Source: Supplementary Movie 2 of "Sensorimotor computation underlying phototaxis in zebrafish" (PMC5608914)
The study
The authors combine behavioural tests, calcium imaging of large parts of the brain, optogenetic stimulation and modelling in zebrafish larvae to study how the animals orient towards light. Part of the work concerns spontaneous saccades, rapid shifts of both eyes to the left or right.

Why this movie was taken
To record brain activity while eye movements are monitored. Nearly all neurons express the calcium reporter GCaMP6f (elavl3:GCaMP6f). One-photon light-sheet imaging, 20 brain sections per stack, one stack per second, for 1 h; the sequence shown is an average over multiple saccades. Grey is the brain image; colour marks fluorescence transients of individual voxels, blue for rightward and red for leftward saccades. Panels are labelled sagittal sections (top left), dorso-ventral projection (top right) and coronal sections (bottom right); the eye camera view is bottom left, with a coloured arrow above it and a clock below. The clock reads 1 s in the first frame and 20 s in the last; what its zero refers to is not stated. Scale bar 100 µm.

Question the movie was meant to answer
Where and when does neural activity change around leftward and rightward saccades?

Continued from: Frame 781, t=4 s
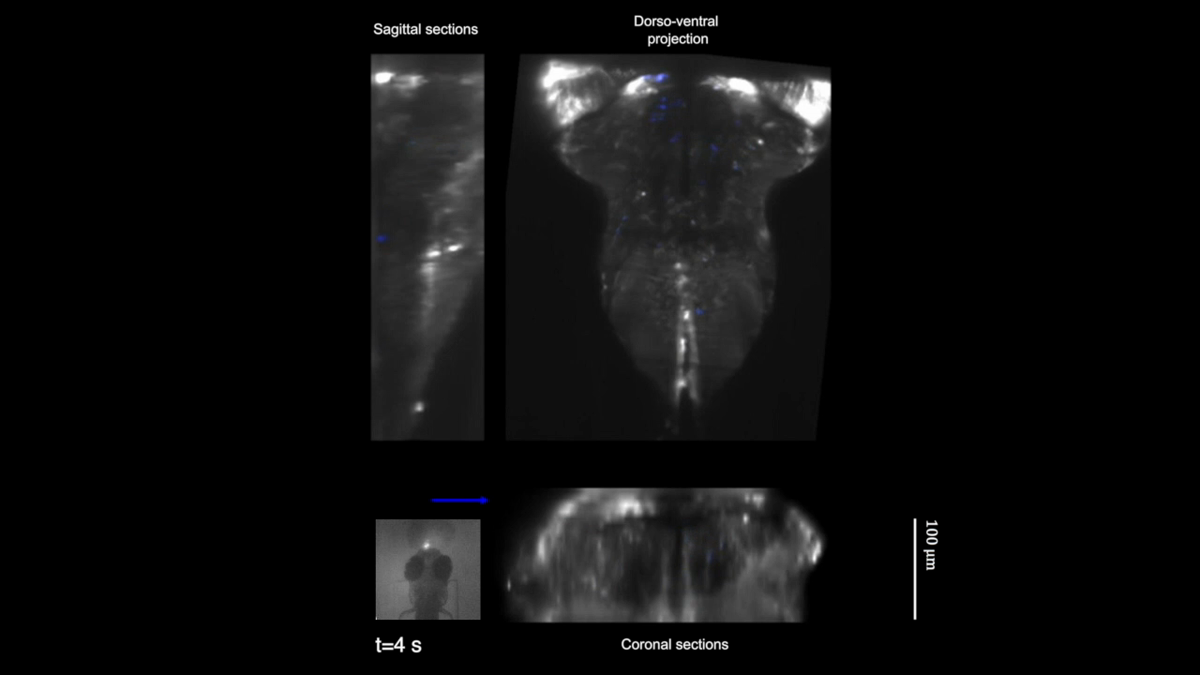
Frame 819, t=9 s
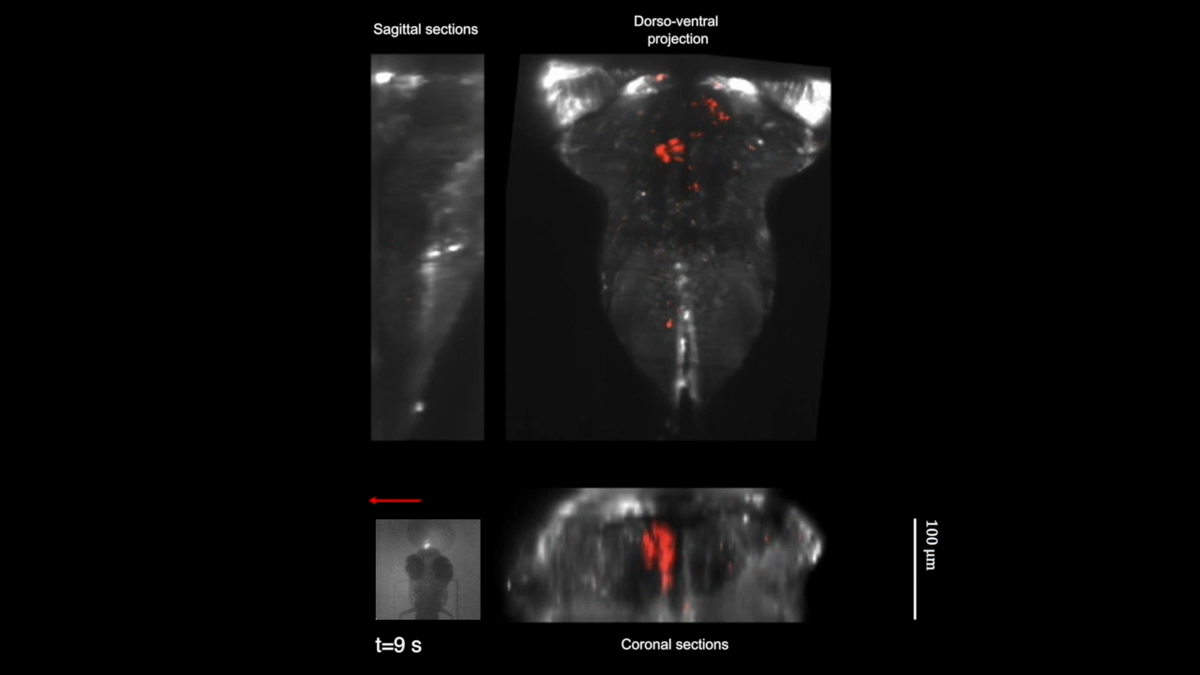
The leftward network commits at the switch, then narrows to cells that go on firing. At 4 s the caudal chain dominates; by 5 s it has thinned, while the left anterior column, right rostral group, ventral cells right of the midline and right lateral cells have all joined. The lateral cells drop out almost completely by 6 s, so GCaMP6f can clear within about a second here. The left column, still showing both limbs at 9 s at about half its peak signal, is therefore probably driven by continued, perhaps recurrent, firing, although weaker lateral signals would cross the display threshold sooner.

The ventral cells right of the midline mostly fade by 8 s, leaving a small remnant. These cells are intermediate between burst and sustained groups, as expected if their drive outlasts the saccade.

At 4 s the coronal view already shows a tall medial limb where the dorsal view has only a small anterior spot, so on this side that view may include part of the caudal chain.

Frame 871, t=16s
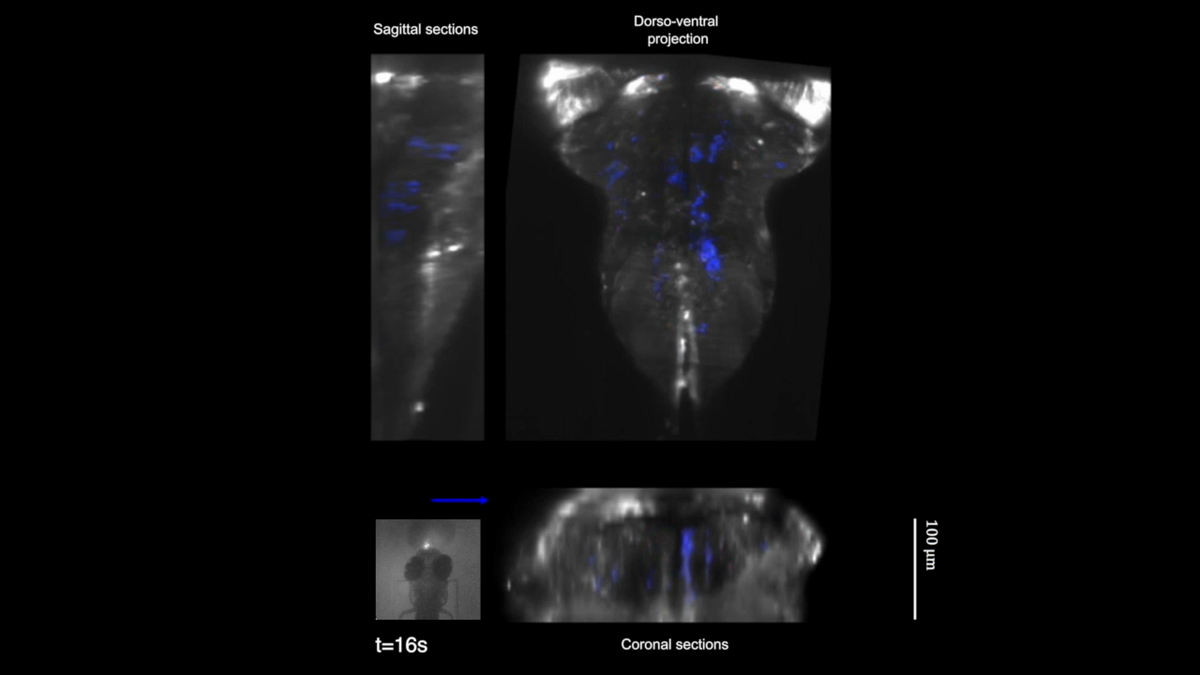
The leftward state fails from within and the rightward saccade then recruits a new set of neurons. The left anterior column has lost its most ventral part by 8 s and stands at about half its peak at 9–10 s; it shortens further from 11 s and is only flecks at 14 s, before the right columns show any signal. This is the same averaged cycle, so it adds no independent support for adaptation or failing recurrent excitation, but it remains consistent with them. From about 13 s the small group just left of the midline brightens, as if preparing the next saccade.

By 16 s the arrow and eyes have reversed. The caudal right-sided chain dominates, the right anterior groups are still small, and left lateral cells are active. The sagittal view, probably just right of the midline, separates these populations in depth: the anterior cells form one band spanning much of the depth, while the more caudal cells lie in several bands toward the dorsal face. Dorsal hindbrain is where putative burst neurons are most frequent (PMC8209155), whereas the abducens complex lies ventrally in rhombomeres 5–6 (PMC8260785), so this part of the chain is more likely premotor than abducens, though nothing here identifies it.

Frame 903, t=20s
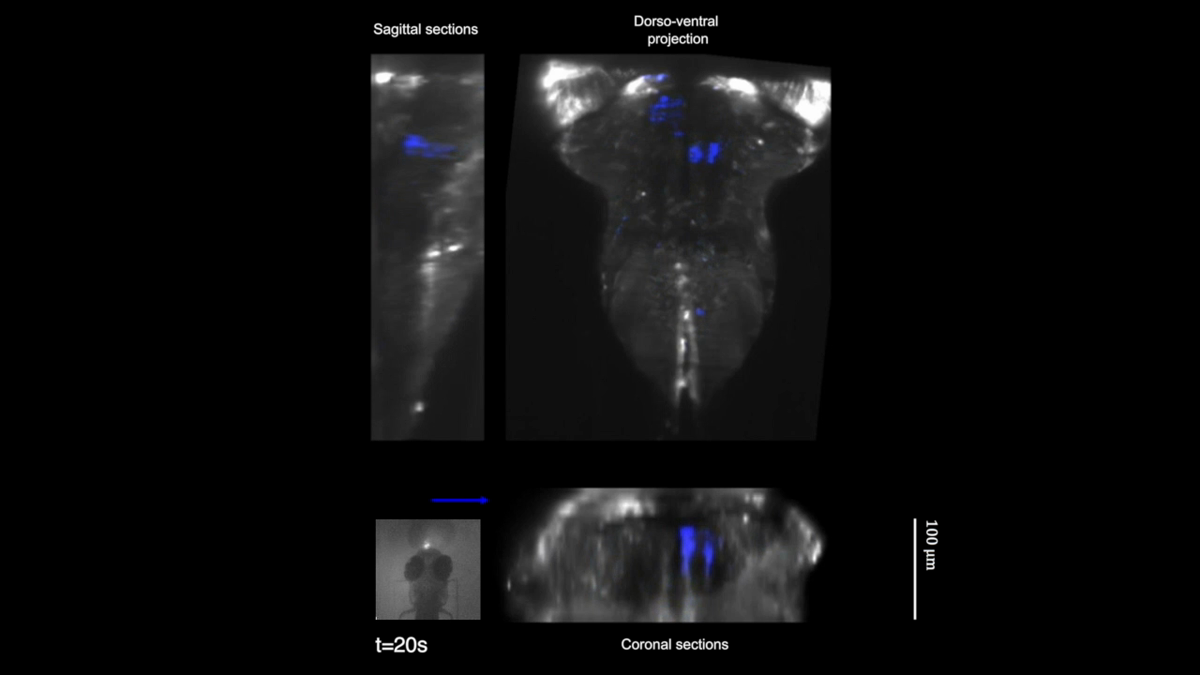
The network repeats its handover from saccade burst to sustained right-sided firing in the replayed cycle. By 17 s the caudal bands have nearly vanished in sagittal section while the anterior band has filled in to the ventral edge of the imaged brain, so a distinct anterior population takes over, perhaps through recurrent excitation. The left rostral group joins by 17 s and persists, while left lateral cells are mostly gone by 18 s.

By 20 s the coronal columns have lost their ventral ends and the sagittal band has retreated from the same face, so the loss is a real dorsoventral difference within one population rather than a feature of one section. The tall coronal limb also matches the anterior band's depth, which indicates that anterior neurons span much of the hindbrain's depth.

Ventral cells left of the midline appear at 17 s and fade alongside the right column's ventral end, so ventral neurons on both sides may share shorter-lived drive, though thresholding could exaggerate this.

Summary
The hindbrain gaze network alternates between two roughly mirrored states, one for each saccade direction, in a 20 s averaged cycle that replays. The leftward state lasts about 12 s by the clock, the rightward about 8 s. Just before each saccade, small groups brighten: a dorsal caudal group before the leftward one (from about 2 s), and a group just left of the midline before the rightward one (from about 13 s). At the leftward switch (4 s), neurons in a midline-to-left caudal chain light up, with a smaller right caudal group. By 5–6 s most of that signal is lost, while the left anterior hindbrain column, the right rostral group and a left caudal focus carry on. The column is at about half its peak by 9–10 s and nearly silent by 14 s. At 16 s the right caudal chain lights up; by 17 s the right anterior columns and left rostral group take over. The columns lose their ventral parts by 20 s and fade to flecks by 3–4 s.

In other work, burst neurons drive saccades, and anterior hindbrain populations in rhombomeres 2–3, which probably inhibit each other, bias turning (PMC4841782). The chain probably includes burst neurons: the study's gaze maps show velocity-tuned cells in similar rows (Supplementary Movie 3). The columns match the ipsiversive anterior hindbrain cells and the rostral group the contraversive cells of rhombomere 1 (PMC8260785). Prolonged firing until adaptation stops it is plausible, but the movie does not identify these cells or show that mechanism.

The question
The movie answers "where" fairly clearly and "when" only partly. Around the saccade (4 s leftward, 16 s rightward), activity is broad: a caudal chain mainly on the saccade side, plus lateral and some opposite-side cells. Seconds later (9 s and 20 s), it is confined mainly to anterior hindbrain columns and a caudal focus on the saccade side, and a rostral group on the opposite side. Most groups appear at or after the switch, but two small ones rise over the preceding two to three seconds. The marking changes wholesale with the arrow, so it labels the last saccade, not a cell's preference. The brain image updates 25 times while the clock counts 20, so clock durations may be short by about a fifth if each image is one stack. Sampling, slow calcium signals, averaging and a display threshold prevent any ordering of firing within the saccade, or separation of cause from consequence.

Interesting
1. Small groups brighten before each saccade: dorsally in the caudal hindbrain before leftward, and left of the midline before rightward. They resemble the pre-saccadic ramping neurons described elsewhere, which are near the midline and mostly contraversive (PMC8260785). I am sure of the rise as displayed; averaging over unequal intervals could smear the next burst backward. Test: align single trials to the upcoming saccade, then ablate these cells and measure fixation time.

2. Each anterior population falls nearly silent before the opposite saccade, over a similar share of its interval on both sides. Self-limiting firing could release the other side, rather than being overthrown by it. I am fairly sure of the fade, unsure of the mechanism, and averaging may set the scaling. Test: analyse single intervals of different lengths, and silence one column optogenetically mid-state.

3. Left rostral-margin signal drops at both switches and returns within seconds. It could be suppressed at saccades or reflect between-saccade state; an artefact from neighbouring bright tissue is possible. Confidence is moderate for the pattern, low for its meaning. Test: motion-corrected single-cell imaging in several fish, with an activity-independent fluorophore as control.

4. Ventral parts of the columns lose signal before dorsal parts on both sides. Ventral cells might adapt sooner or receive weaker recurrent drive. I am fairly sure of the sequence as displayed, but thresholding could create it. Test: compare unthresholded decay constants by depth, then record ventral and dorsal cells electrically.

